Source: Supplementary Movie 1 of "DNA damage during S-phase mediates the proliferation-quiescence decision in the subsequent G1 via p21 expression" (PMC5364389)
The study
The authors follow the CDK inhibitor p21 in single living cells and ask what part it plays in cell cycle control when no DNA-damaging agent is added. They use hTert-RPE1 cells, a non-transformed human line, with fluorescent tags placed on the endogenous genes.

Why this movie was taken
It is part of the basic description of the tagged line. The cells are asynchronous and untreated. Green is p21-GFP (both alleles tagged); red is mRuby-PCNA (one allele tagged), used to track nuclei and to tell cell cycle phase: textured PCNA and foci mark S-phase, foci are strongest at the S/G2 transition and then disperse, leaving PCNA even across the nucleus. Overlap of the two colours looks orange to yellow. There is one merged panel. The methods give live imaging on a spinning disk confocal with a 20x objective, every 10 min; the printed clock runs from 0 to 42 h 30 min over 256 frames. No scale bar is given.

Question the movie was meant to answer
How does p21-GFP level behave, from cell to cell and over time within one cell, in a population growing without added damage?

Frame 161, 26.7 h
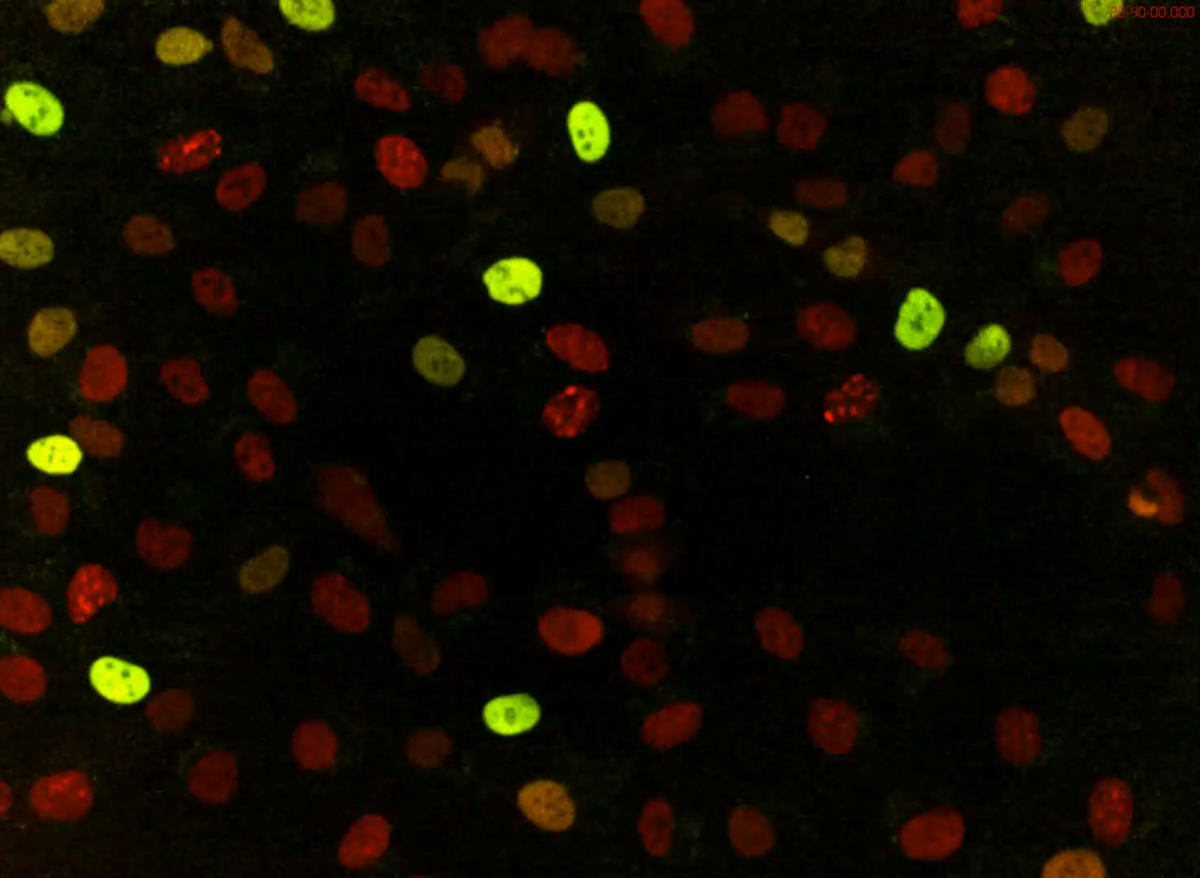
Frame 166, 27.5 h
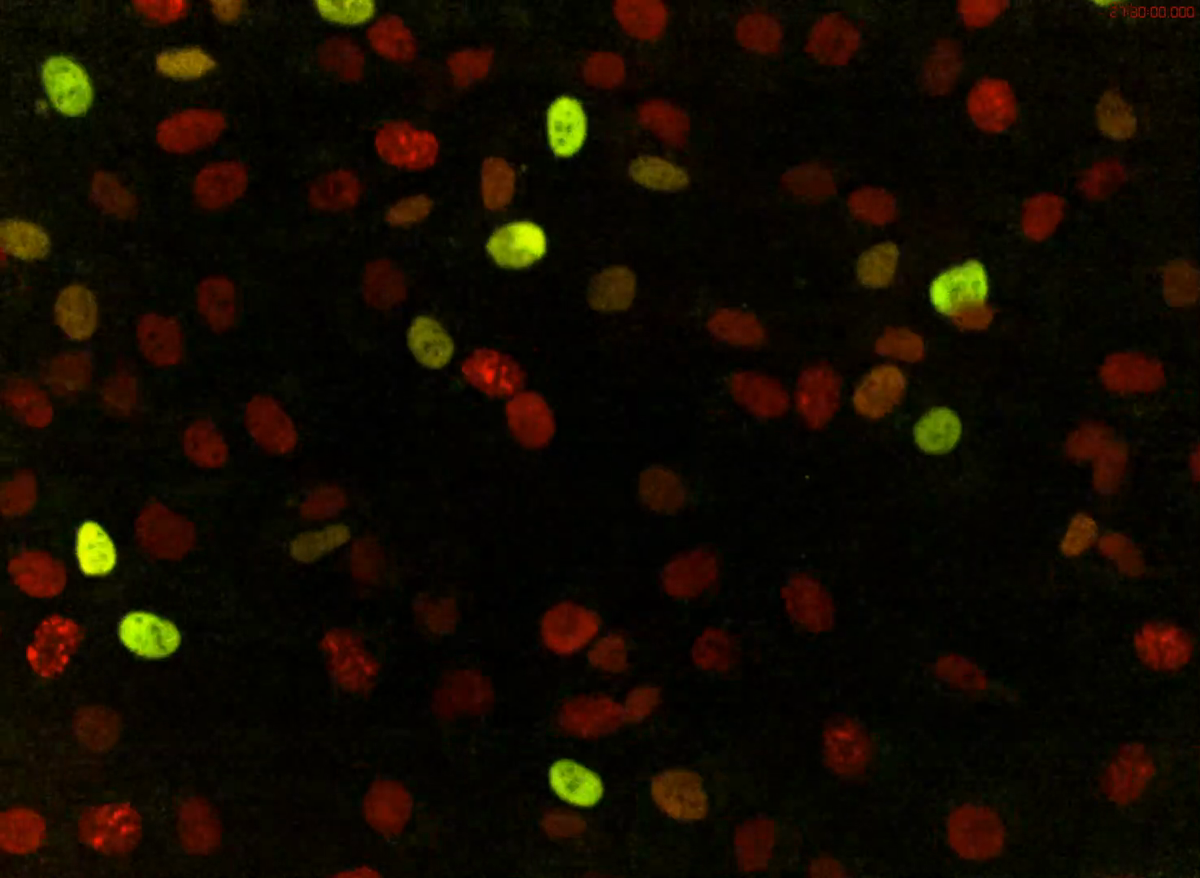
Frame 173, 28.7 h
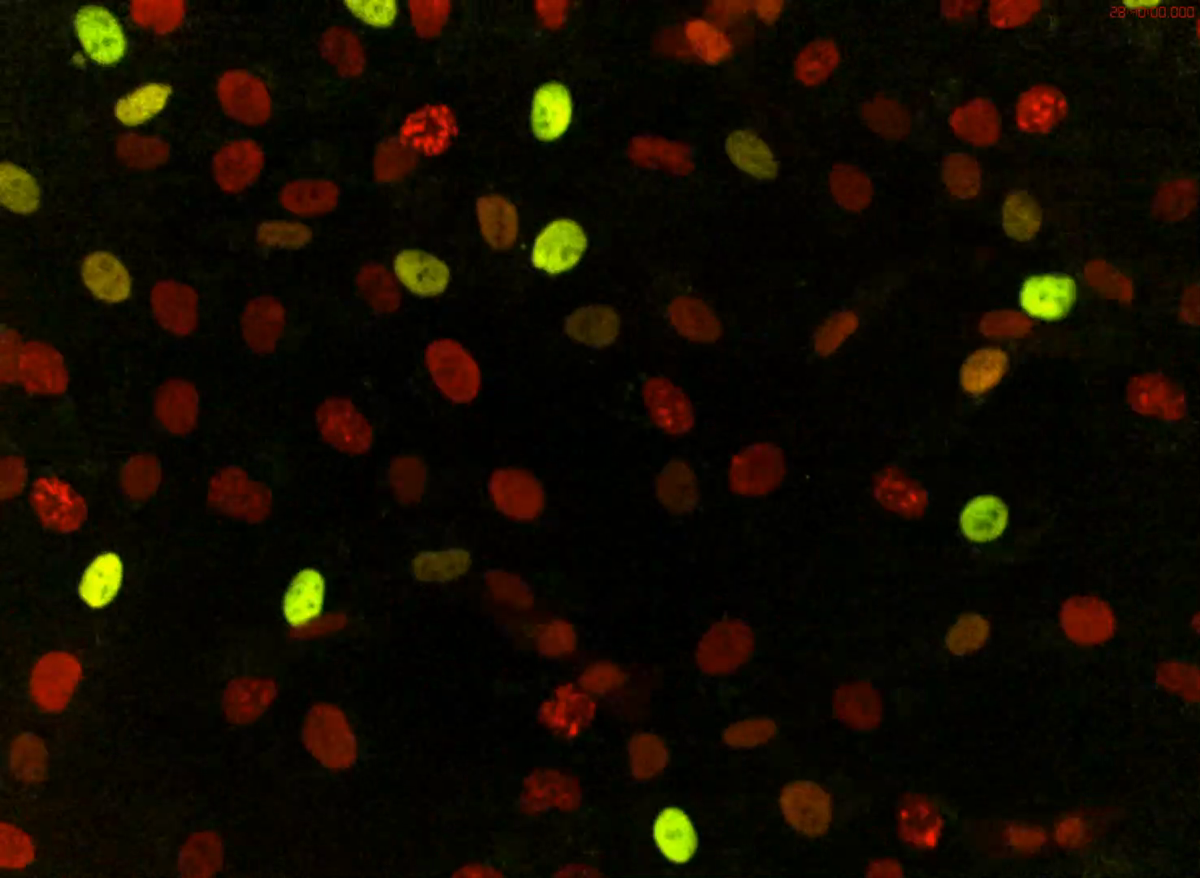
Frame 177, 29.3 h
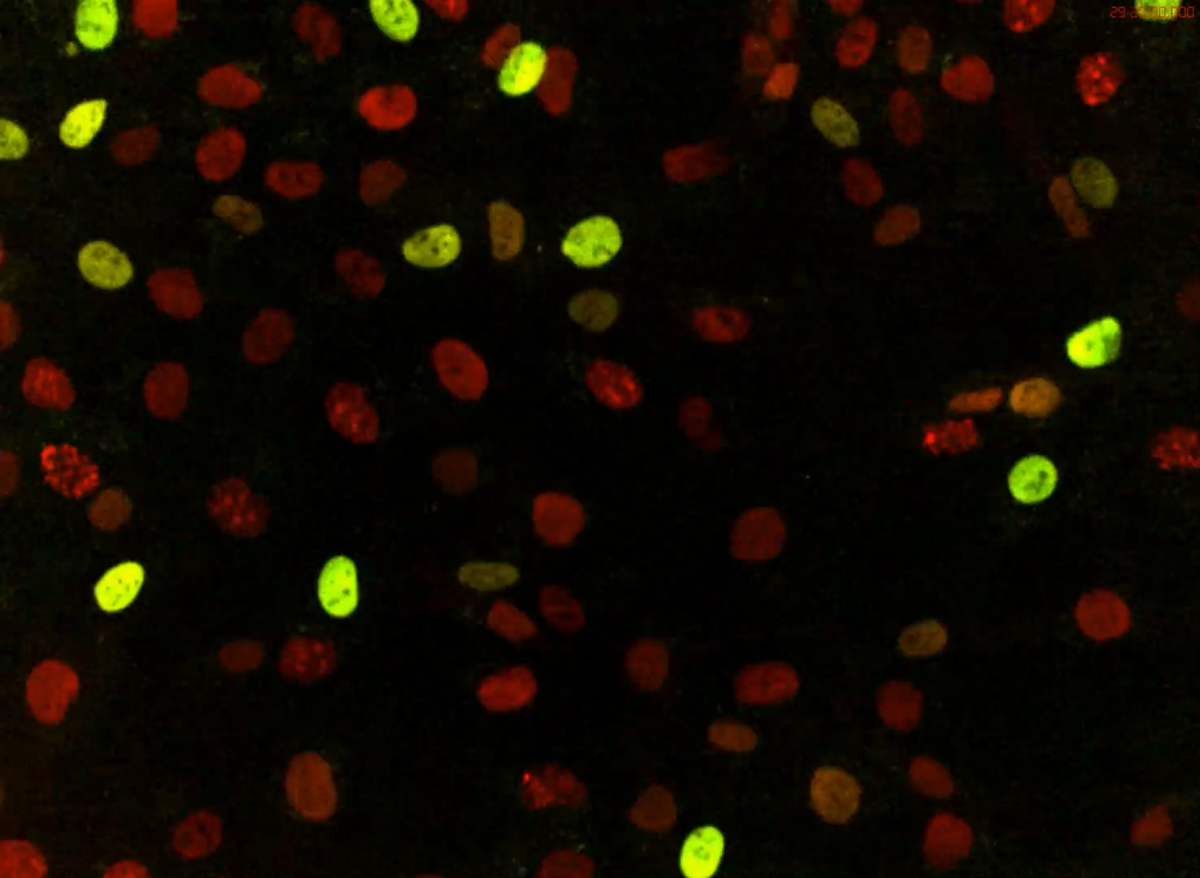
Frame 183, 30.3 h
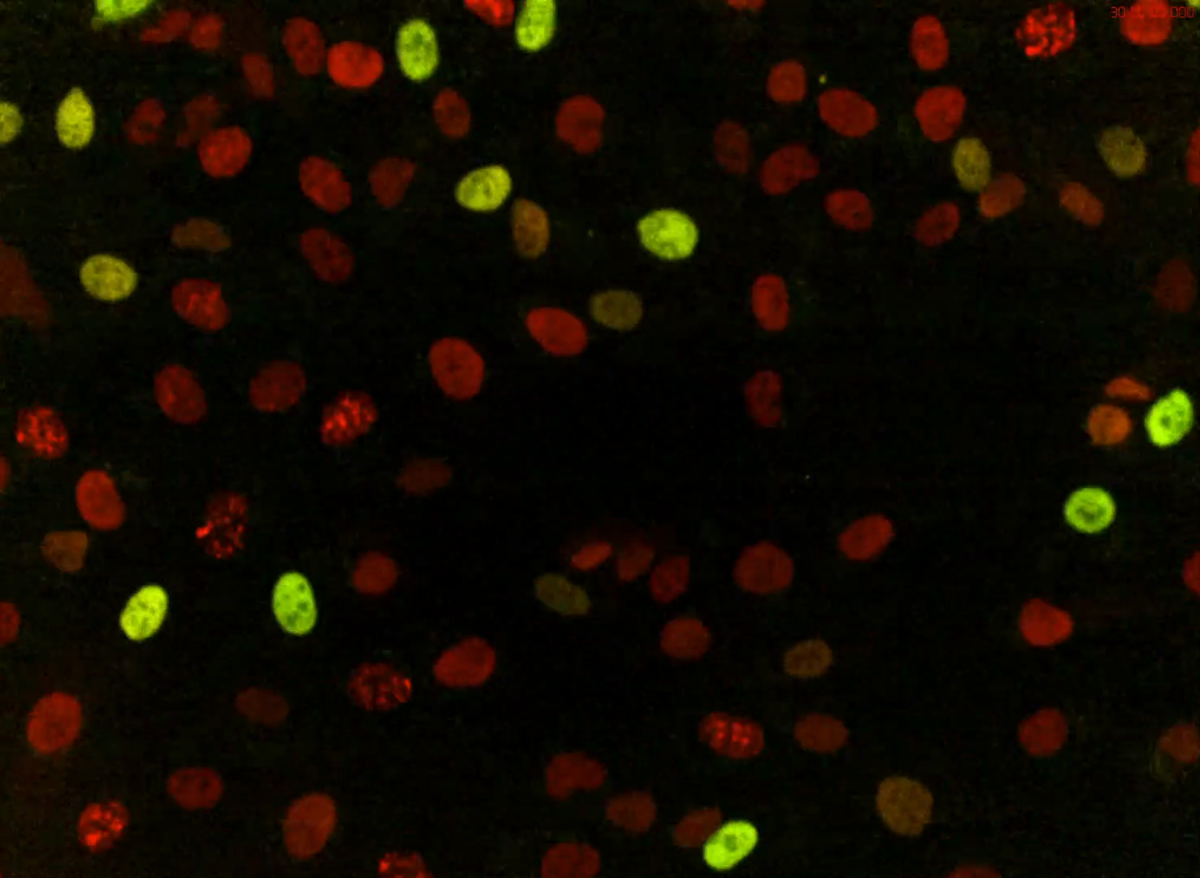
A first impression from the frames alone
PCNA fades to almost nothing in cells with only modest p21. Seen: the first nucleus has mixed PCNA and p21 at about 25.5 h, becomes relatively p21-dominated by 28-32 h, and by 37-38.8 h is a dim nucleus with p21 but hardly any PCNA. It does not divide. A lower-centre nucleus makes a similar shift between 37.0 and 42.5 h. Neither is saturated, and p21-low neighbours keep clear PCNA, so display clipping or uniform bleaching explains it poorly. Established: p21-dependent repression of E2F/DREAM targets can lower PCNA in quiescence. Inference: this marks progressive deepening of quiescence, in which how long p21 is held may matter as much as its peak. The PCNA/p21 ratio may act as a clock of time since cycle exit.

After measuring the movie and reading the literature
Arrested cells lose PCNA, as already known
Two human cells with moderate p21 lost most of their PCNA signal over about 8 to 15 hours while staying in focus, but PCNA loss on leaving the cell cycle is an established marker and the source paper already plots it for one cell.

When a cell leaves the cycle it stops making replication proteins, so PCNA should run down. The first reader saw this in two nuclei with moderate p21 and proposed that the PCNA/p21 ratio times quiescence. The tests that proposal needs (a CDK2 readout, p21 removal, follow-up to re-entry) cannot be run on this movie.

The fading is real in 2 of 2 nuclei, but one track began on the wrong cell. The mixed nucleus below-left of the bright cell at 25.5 h goes on to gain p21. The one that fades arrives from the upper right, probably one of a pair of young nuclei seen at about 22-23 h. The second is a daughter of a division at about 32 h.

Red includes a share of green: the 3rd percentile of red follows a line of slope 0.55-0.61, and in the Nutlin movie red climbs with green until both saturate. After subtracting 0.58 of green, PCNA falls from 47 to 9 in 12.5 h in the first cell and from 52 to 10 in 8 h in the second. p21-negative nuclei lose about 15%, and late edges are as sharp as neighbours'.

Two parts of the description change. The first cell loses p21 as well. And modest p21 is not special in this movie: PCNA falls in 6/6 moderate and 4/4 bright unsaturated tracks, against 11/57 low-p21 tracks, though the bright count drops to 2/4 with a smaller correction. In the DMSO movie the contrast repeats for moderate cells (15/20 against 35/113) but weakly or not for others (G 15-25 10/22, bright 3/5), and some moderate tracks rise. These tracks are automated, and low-p21 tracks include S-phase cells that gain PCNA, so cell cycle phase explains part of the contrast.

The best explanation is the known loss of PCNA on cell cycle exit; cause and mechanism are inferred. Fig. 1b of the source paper plots such a fall in one cell, and the text read does not discuss it. Supplementary figures and Figs 2-7 were not viewed. Zerjatke et al. report loss of endogenous mRuby-PCNA in RPE-1 as an early marker of quiescence, also on starvation and crowding.

The deeper reading is not supported. In Fig. 1b the cell whose PCNA fell to about 7 then enters S-phase. The two cells here lose PCNA at different rates, about 5-6 and 3.5 h half-times, and the ratio follows p21 swings.

What remains is one cell in which PCNA stays down as p21 vanishes: a single case near the display floor, with failing health not excluded.

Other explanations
1. Bleaching of red: about 2%. p21-negative nuclei lose roughly 15% while A and B lose 5-fold or more.
2. Loss of focus: about 3%. Late edge widths match neighbours, and defocus cannot move R/G from about 3.5 to 1.
3. Joined tracks: true of the first reader's starting nucleus. The corrected track A agrees in two trackers; B rests on one tracker plus image strips.
4. Display or bleed-through: red contains some green, by LUT, optics or codec; origin untested. It would hide PCNA loss, not create it, but it leaves residual R* of 5-10 uncertain and makes the bright-p21 slopes depend on alpha.
5. General decline or death of cell A: about 15%, for that cell only. For: p21 also fades to background by frame 250. Against: area and edges are normal until about frame 240 and no fragmentation was seen. Cell B keeps G near 28-36 late on, so it is not covered.
6. PCNA loss in G1/G0 not caused by p21: about 25%, compatible with the best explanation. Zerjatke et al. see it on serum starvation and contact inhibition, and the field is crowded late. It removes the causal role given to p21, not the fall itself.

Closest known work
Nearest: PMC5464964 (Zerjatke et al. 2017), opened by passages. Same: endogenous mRuby-PCNA in RPE-1; section and Fig. 2 titled 'Loss of mRuby-PCNA Is an Early Marker of Cell Cycle Exit and Quiescence', with single-cell tracks of decline during 48 h serum starvation, and loss on contact inhibition. Differs: arrest was imposed in the passages read, and decline was not compared by p21 level there.
PMC5364389 (source), opened. Same: Fig. 1b, PCNA falling under moderate and high p21. Differs: one cell, not discussed in the text read.
PMC8703172, opened by passages: spontaneous G0 of varying duration and depth with a p27 sensor; no PCNA passage returned.
Seen in listings only, not opened: PMC5608403, PMC9090780.
Left as new: nothing established; only the one-cell lead under novel_case.

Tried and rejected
First segmentation and linking run gave no output. High-frequency regression of red on green rejected as a leak test: slopes near 1 are expected from shared texture and chroma subsampling. Nutlin-3 movie rejected as a positive control: 620 of 628 late nuclei have G above 160 and red rises with it. Raw R/G rejected because of the green-dependent floor. Saturated p21 tracks are listed but not used. The claim that bright p21 cells also lose PCNA was narrowed: 4/4 here at alpha 0.58, but 2/4 at 0.45 and 3/5 in DMSO.

